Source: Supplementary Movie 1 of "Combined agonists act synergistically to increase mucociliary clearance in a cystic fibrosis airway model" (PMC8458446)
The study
The authors study mucus clearance in tracheas taken from pigs and ferrets, including cystic fibrosis ferrets, and test a drug that raises cAMP (forskolin, Fsk) and a low dose of a cholinergic drug that raises calcium (carbachol, Carb), separately and together.

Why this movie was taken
It is an example of the optical assay for mucus secretion from single submucosal glands. Wild-type pig tracheal mucosa, dissected off the cartilage, is mounted mucosal side up with the glands bathed in Krebs buffer. The surface is dried and covered with water-saturated mineral oil; mucus released by glands appears as "mucus bubbles" within the oil layer. Colour macro photographs under oblique illumination; no fluorescent marker. Single panel, one preparation: basal for 20 min, 0.3 µM carbachol for 30 min, then 0.3 µM carbachol + 10 µM forskolin for 30 min, at 10 min intervals. Printed labels give condition and time; the T count appears to restart with each condition. Scale bar 2 mm.

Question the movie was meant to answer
How do the mucus bubbles in the oil-covered area compare, in size and number, between the three conditions?

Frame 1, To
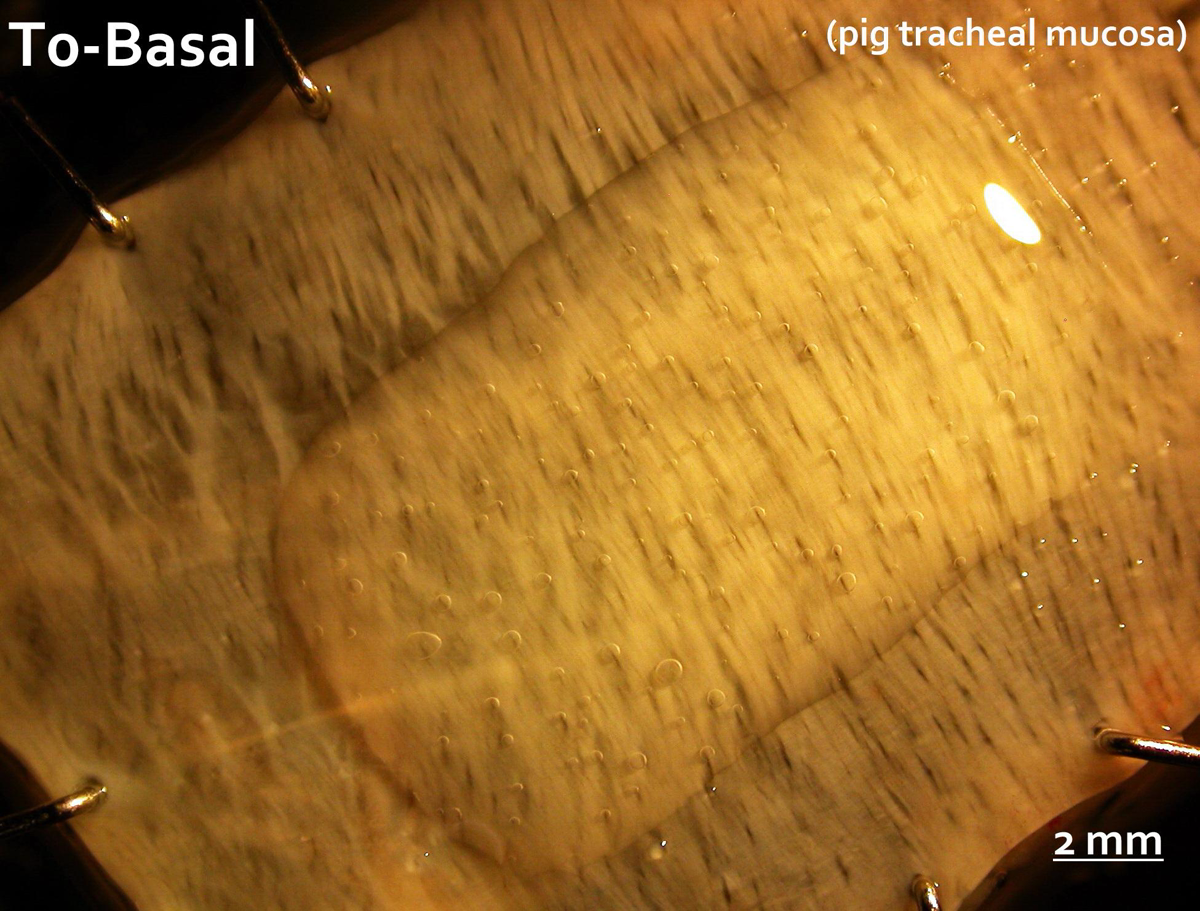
The submucosal glands of this pig trachea lie beneath the surface epithelium, and each empties through a duct onto the mucosal face. In pig glands, serous and mucous cells are mixed through most of each acinus, and both carry transcripts for CFTR, the calcium-activated chloride channel TMEM16A and the other parts needed to secrete fluid along with mucin (PMC8794846). Carbachol mimics acetylcholine and raises calcium, which opens potassium channels and, at higher doses, calcium-activated chloride channels; forskolin raises cAMP, which opens CFTR. The experiment asks whether a weak calcium signal alone moves much mucus, and whether adding cAMP makes the same glands secrete more than that.

Under oil, the watery mucus from a duct cannot spread or evaporate, so it rounds up, and bubble growth over time reports that gland's secretion rate. At the start of the basal period, the oil-covered mucosa already carries many scattered bubbles, most about 0.1–0.3 mm across and a few near 0.5 mm. These probably reflect slow basal secretion or mucus left after drying, though some could be trapped droplets; one frame cannot give a rate. The dark, aligned streaks are probably structures within the mucosa, such as glands or folds, and do not themselves report secretion.

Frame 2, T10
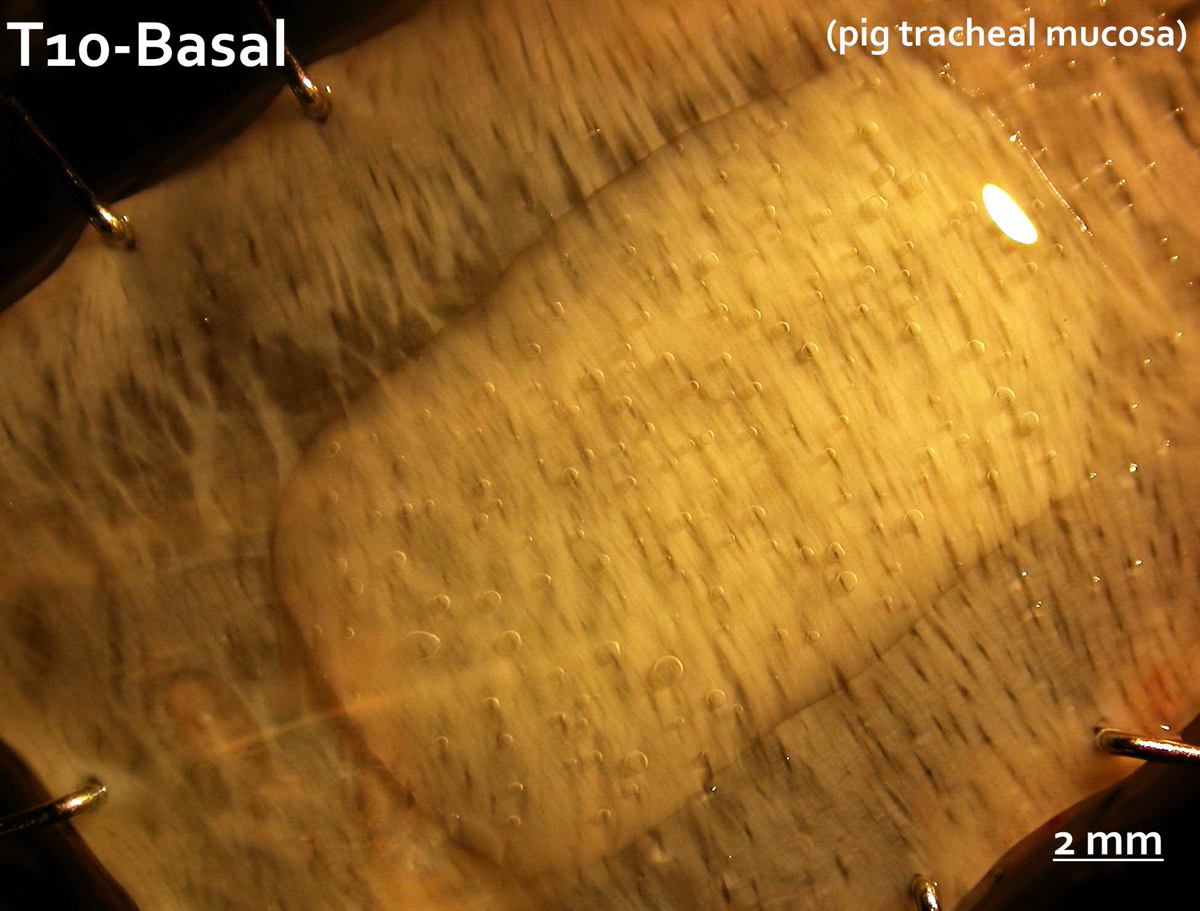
Without an agonist, the glands already secrete slowly during these 10 minutes. Many bubbles widen in place, typically by about 0.05 mm: one near the far end goes from about 0.3 to nearly 0.4 mm, and another near the rounded end from about 0.33 to 0.4 mm. Others, including some toward the rounded end, barely change, and no clear new population of bubbles appears. Growth at a fixed point fits mucus leaving a duct, so the swelling bubbles are probably fed by glands; the static ones could still be trapped droplets.

Volume rises with the cube of diameter, so small swelling can hide real secretion. If the bubbles are roughly spherical, the clearest ones gain about half a nanolitre per minute on average, and the fastest 1–2 nl/min. That is low output, as expected with little calcium or cAMP drive and no nerve input from the brain, although recent drying and handling of the surface could have provoked some of it.

The mucosa outside the oil darkens in patches, probably from drying or a shift in the underlying tissue or fluid; it is not a readout of gland output.

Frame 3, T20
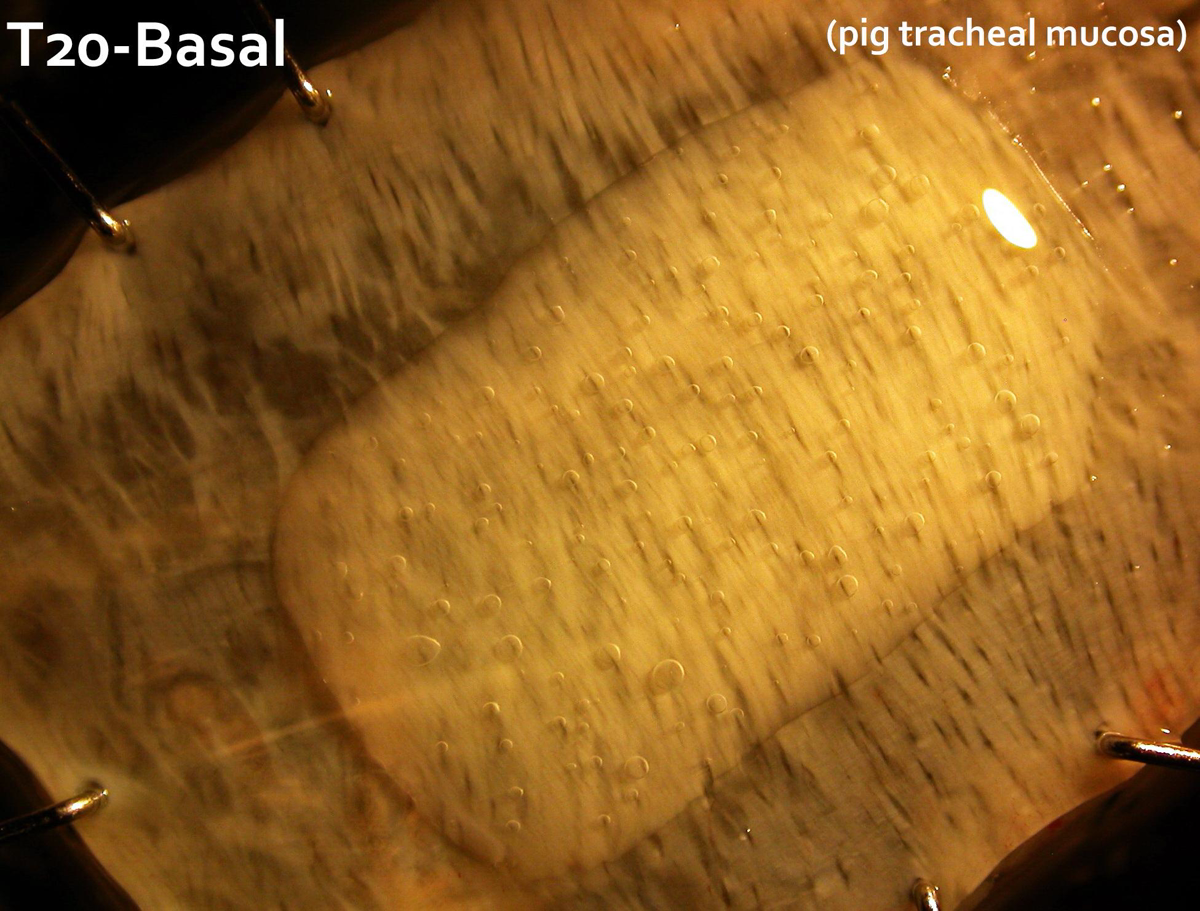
The unstimulated glands keep secreting slowly and unevenly. Most bubbles hold their place and size, but several near the far end and side margin of the oil pool swell slightly. One near that margin widens from about 0.2 mm to between 0.25 and 0.3 mm, which, if it is roughly spherical, means several tenths of a nanolitre per minute. A larger bubble nearby barely changes, so size alone does not show which glands are active now. Growth at a fixed point supports a duct origin for the swelling bubbles; the static ones could still be trapped droplets.

The difference between neighbours probably reflects gland size, duct patency or residual local nerve and mediator activity, none of which is visible here. Outside the oil, many of the glistening points beside this margin fade, probably because exposed liquid evaporates, spreads or is absorbed, losses that the oil limits.

This low, patchy output is the baseline for judging carbachol.

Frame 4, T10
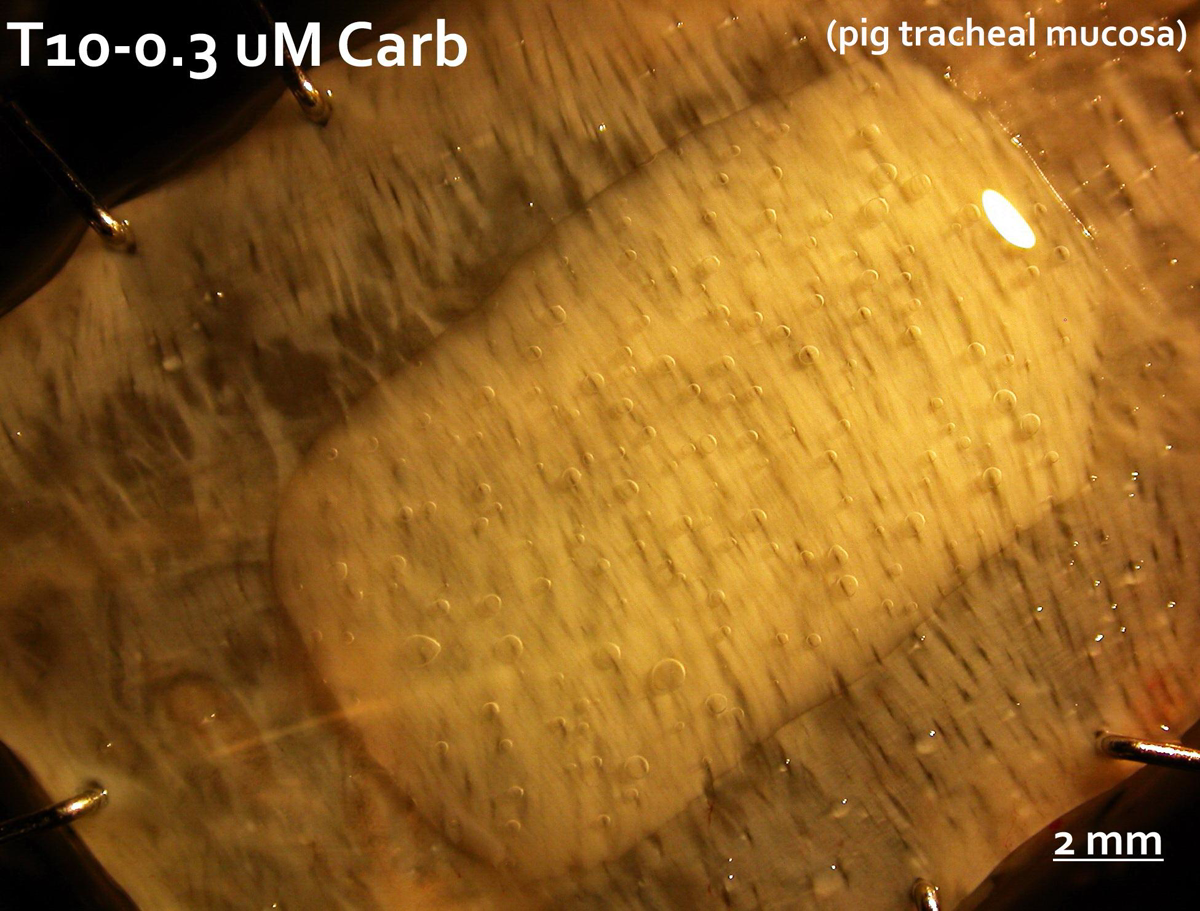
Low-dose carbachol produces no clear rise in gland output in its first 10 minutes. Under the oil, many bubbles keep their places and nearly their sizes, while others go on swelling at about the basal pace. Near the side margin one goes from just under 0.3 mm to slightly over it, and a faint neighbour becomes more distinct. The clearest bubbles still gain well under 1 nl/min on average, and no large new population appears.

The exposed mucosa beside the oil changes more. Many new glistening points appear, some on low, rounded mounds, as expected if fluid is emerging from scattered ducts and wetting the surface. Carbachol in the bath should reach these glands too, so this may be early secretion, but leaked or condensed fluid would look similar.

The dose is low for this tissue: half-maximal secretion in adult pig tracheal glands needs about 0.6 µM carbachol (cited in PMC3164206). The calcium rise may therefore be too small, or too slow to build, to open many potassium or calcium-activated chloride channels, and without cAMP CFTR probably adds little. The frames cannot separate these steps.

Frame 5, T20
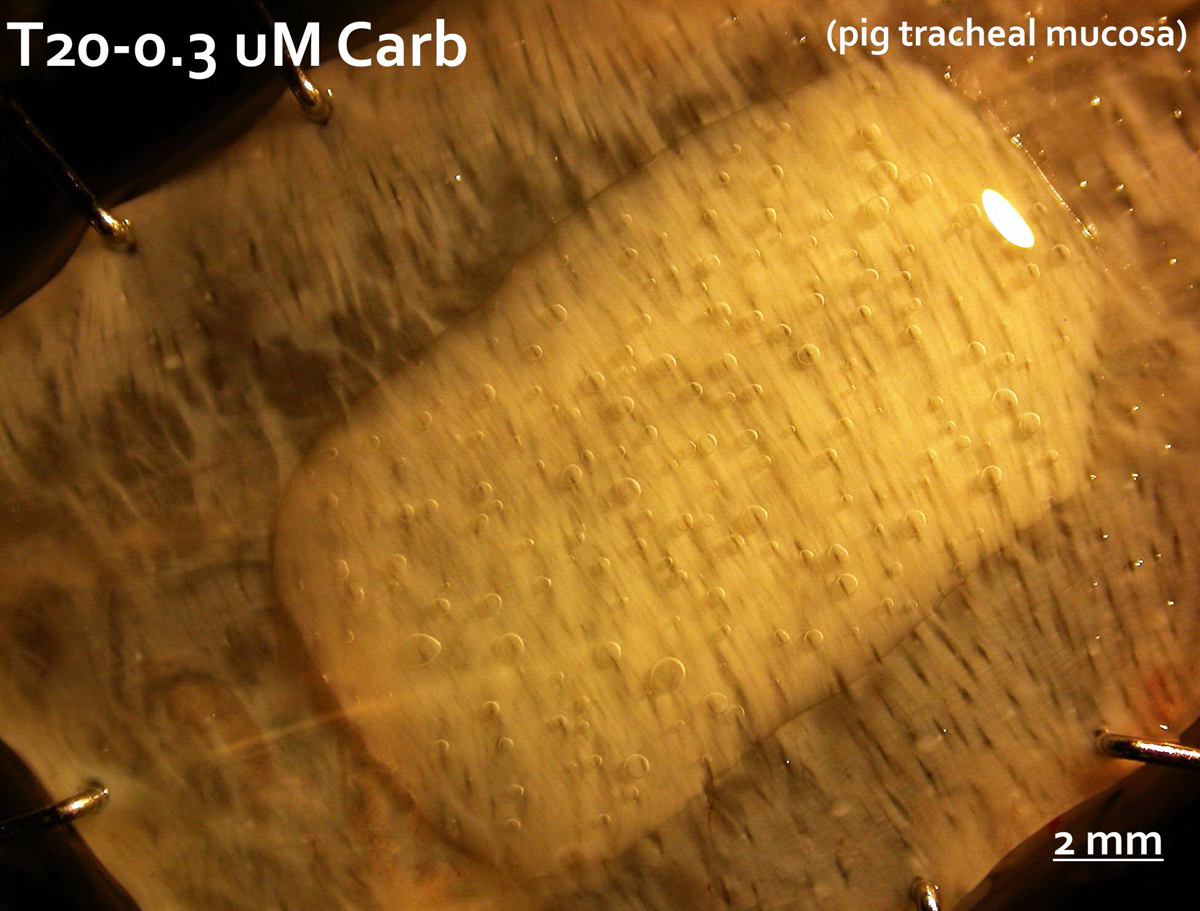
Under low-dose carbachol, the glands now secrete a little faster, but unevenly. Many bubbles under the oil still hold their size, while several swell in place without moving. In the middle of the pool, one widens from roughly 0.35 to 0.5 mm and a neighbour also enlarges clearly; near the far end, others gain only a few hundredths of a millimetre. If roughly spherical, the modest growers receive about 1 nl/min or less and the strongest perhaps a few, although merging with a small neighbour could add to that jump.

Fixed-point growth fits ducts delivering mucus. The spread probably reflects glands near their calcium threshold, with differences in muscarinic sensitivity, size or duct patency deciding which respond.

Most of the mounds and glistening points on the exposed mucosa beside the oil have gone, so my earlier suggestion that they marked early secretion is weakened: that fluid was transient, and evaporation, absorption or spreading could all remove it.

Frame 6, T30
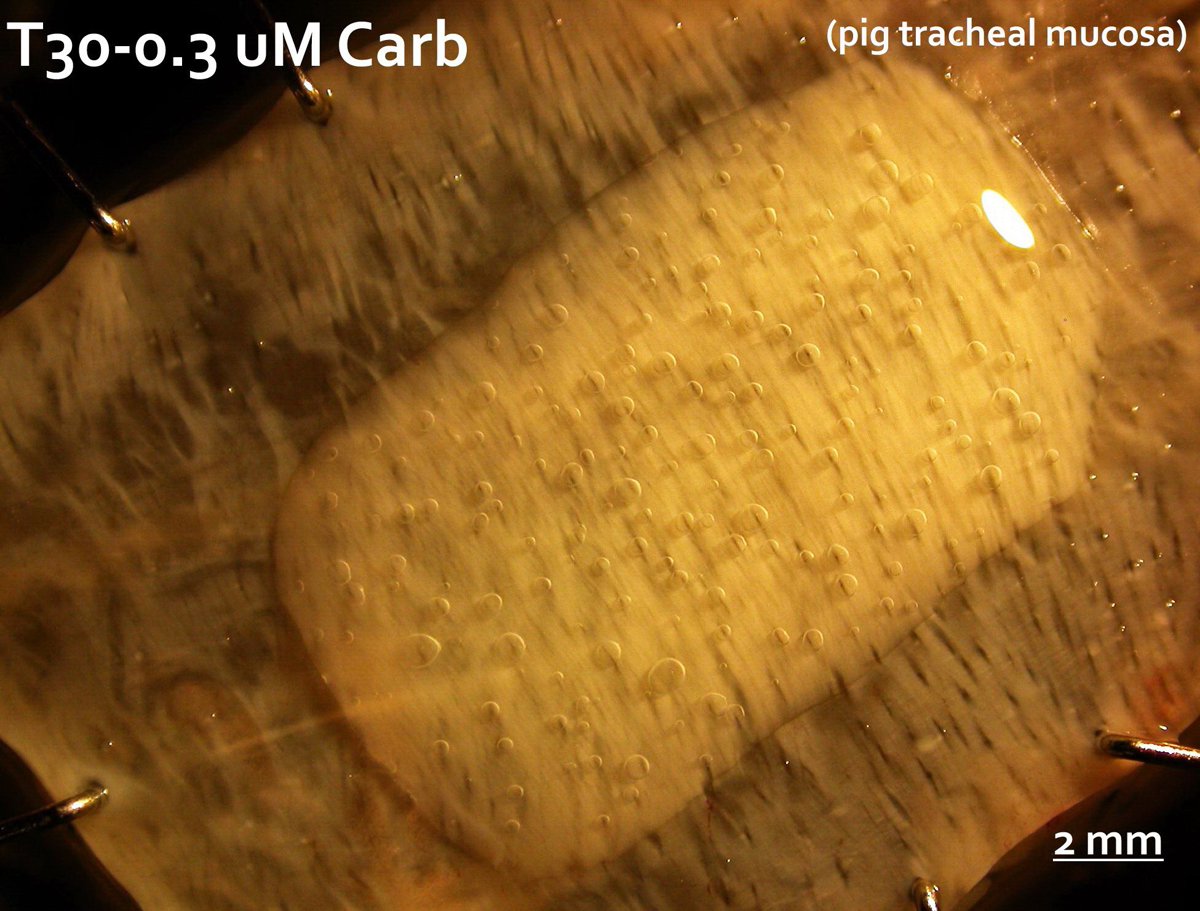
Low-dose carbachol keeps the glands secreting through its third 10-minute interval, still slowly and unevenly. The clearest new output is in the middle of the pool, where a bubble that was barely visible, about 0.15 mm wide, reaches about 0.35 mm, or between 1 and 2 nl/min if roughly spherical. A gland there that had delivered almost nothing has probably crossed its threshold. Near the side margin and rounded end, several others widen without moving by a few hundredths of a millimetre. The largest bubble near the rounded end, roughly 0.6 mm wide, barely changes, but at that size a few nanolitres would add almost no width.

Continued growth suggests the weak calcium signal has not faded completely, but the frames show no general surge, and the average pace remains little above the basal one. The dose may be too low to open enough potassium and calcium-activated chloride channels, or potassium channels may supply some driving force while closed CFTR restrains fluid flow. Adding forskolin to the same glands will test whether cAMP increases output, although with carbachol still present and time passing, the sequence cannot by itself separate synergy from forskolin's own effect.

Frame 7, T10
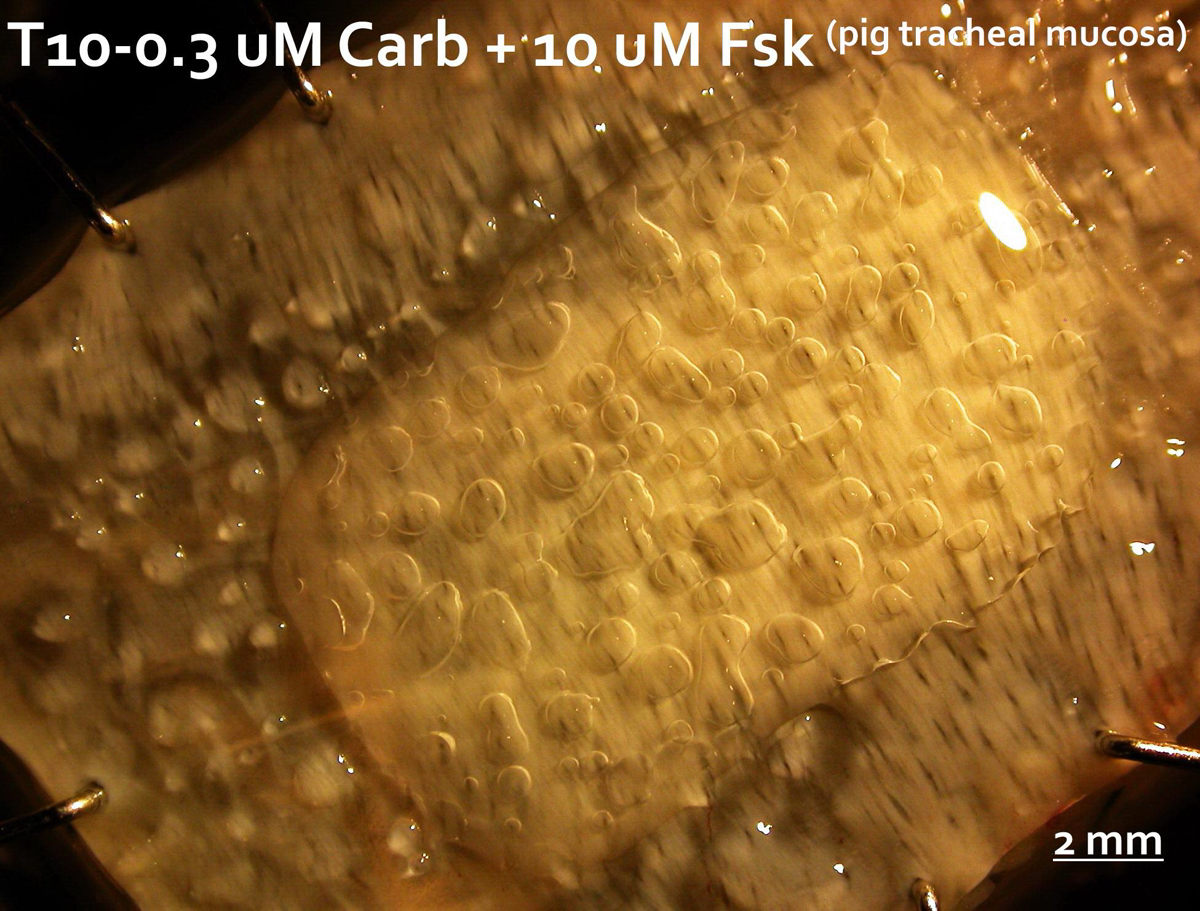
Within 10 minutes of adding forskolin, the glands shift from a trickle to vigorous secretion across the whole oil-covered area. One bubble near the rounded end widens from just under 0.4 to about 0.9 mm; even as a flattened cap, that probably means 10 nl/min or more, against roughly 1 nl/min or less before. Neighbours fuse into irregular, lobed pools, so bubble number no longer counts active glands. Many previously static bubbles now swell, making trapped droplets an unlikely origin for most, and sites that showed almost nothing now carry bubbles of 0.2–0.35 mm, so quiet glands have been recruited. A few stay small, perhaps fed by weak or obstructed glands.

Rounded, glistening mounds also rise on the exposed mucosa beyond the rounded end and along one side of the oil, probably mucus emerging faster than it is lost. Beside the opposite margin few form.

The speed fits cAMP opening apical CFTR while carbachol's calcium signal keeps potassium channels open, sustaining the drive for anion exit, with water following. Other work describes a second kind of synergy, at higher agonist levels, in which added calcium drives secretion without CFTR (PMC5103292). Forskolin at 10 µM, above its half-maximal dose for adult pig tracheal glands (cited in PMC3164206), could also act alone, so synergy and channel remain unproven here.

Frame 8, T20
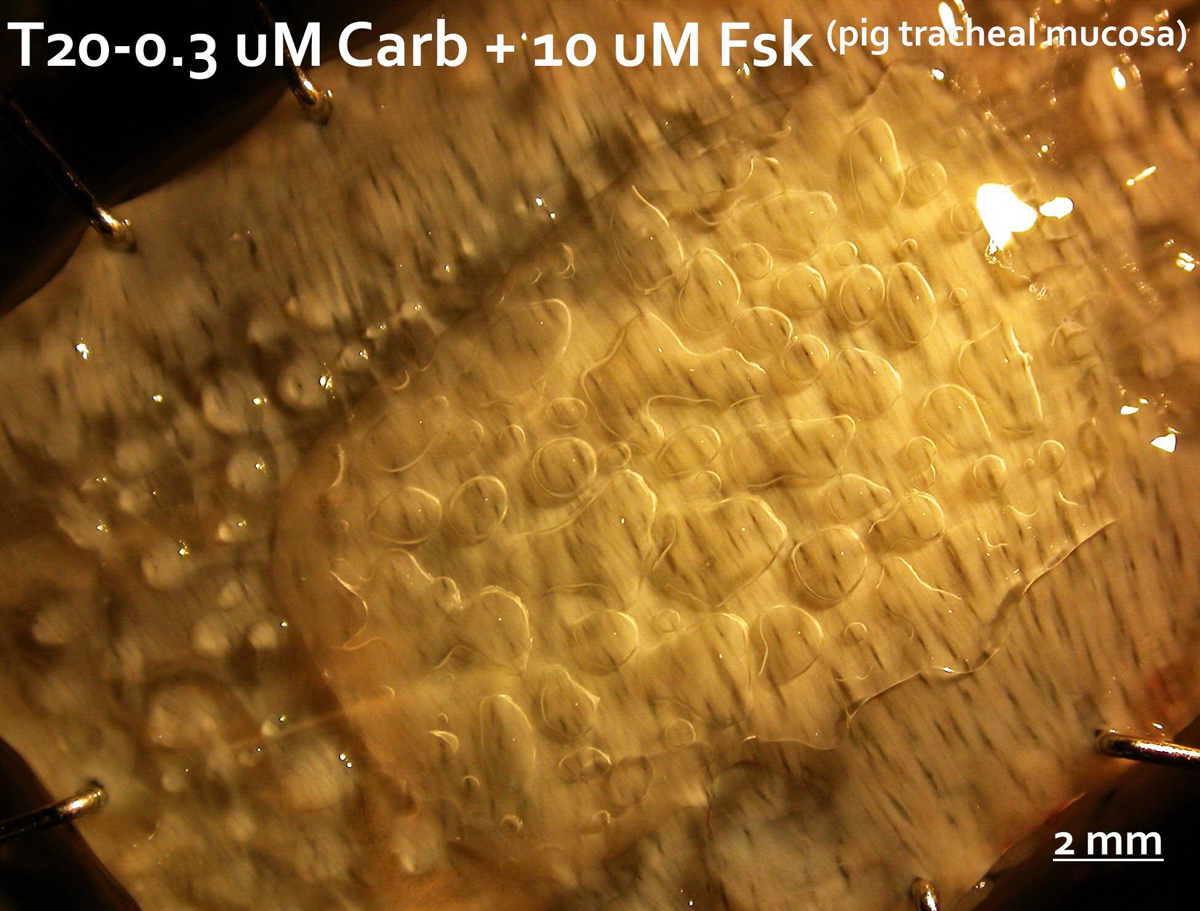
The glands keep secreting strongly through the second 10 minutes of combined stimulation, so this is more than a brief release of stored mucus. One large mid-pool bubble, already pooling the mucus of about three glands, widens from about 1.2 to nearly 1.4 mm, and a smaller separate one near the far end from about 0.6 to 0.7 mm. If they are roughly hemispherical, these gains mean about 20 nl/min, or some 7 per gland, and about 4 nl/min, less if they are flatter.

Elsewhere the mucus of neighbouring glands fuses into lobed pools, one about 3 mm across. The lower bubble count therefore reflects merging, not glands shutting off, and single-gland rates can no longer be read there. A few bubbles remain below 0.5 mm, still marking weak or obstructed glands.

The oil's lower margin also moves outward, perhaps pushed by accumulating mucus, though oil creep could contribute. Mounds persist on the exposed mucosa, unlike the transient glistening under carbachol alone.

Sustained output probably needs continued chloride and bicarbonate exit, through cAMP-activated CFTR and perhaps calcium-activated chloride channels, with calcium also supporting the driving force; neither step is visible.

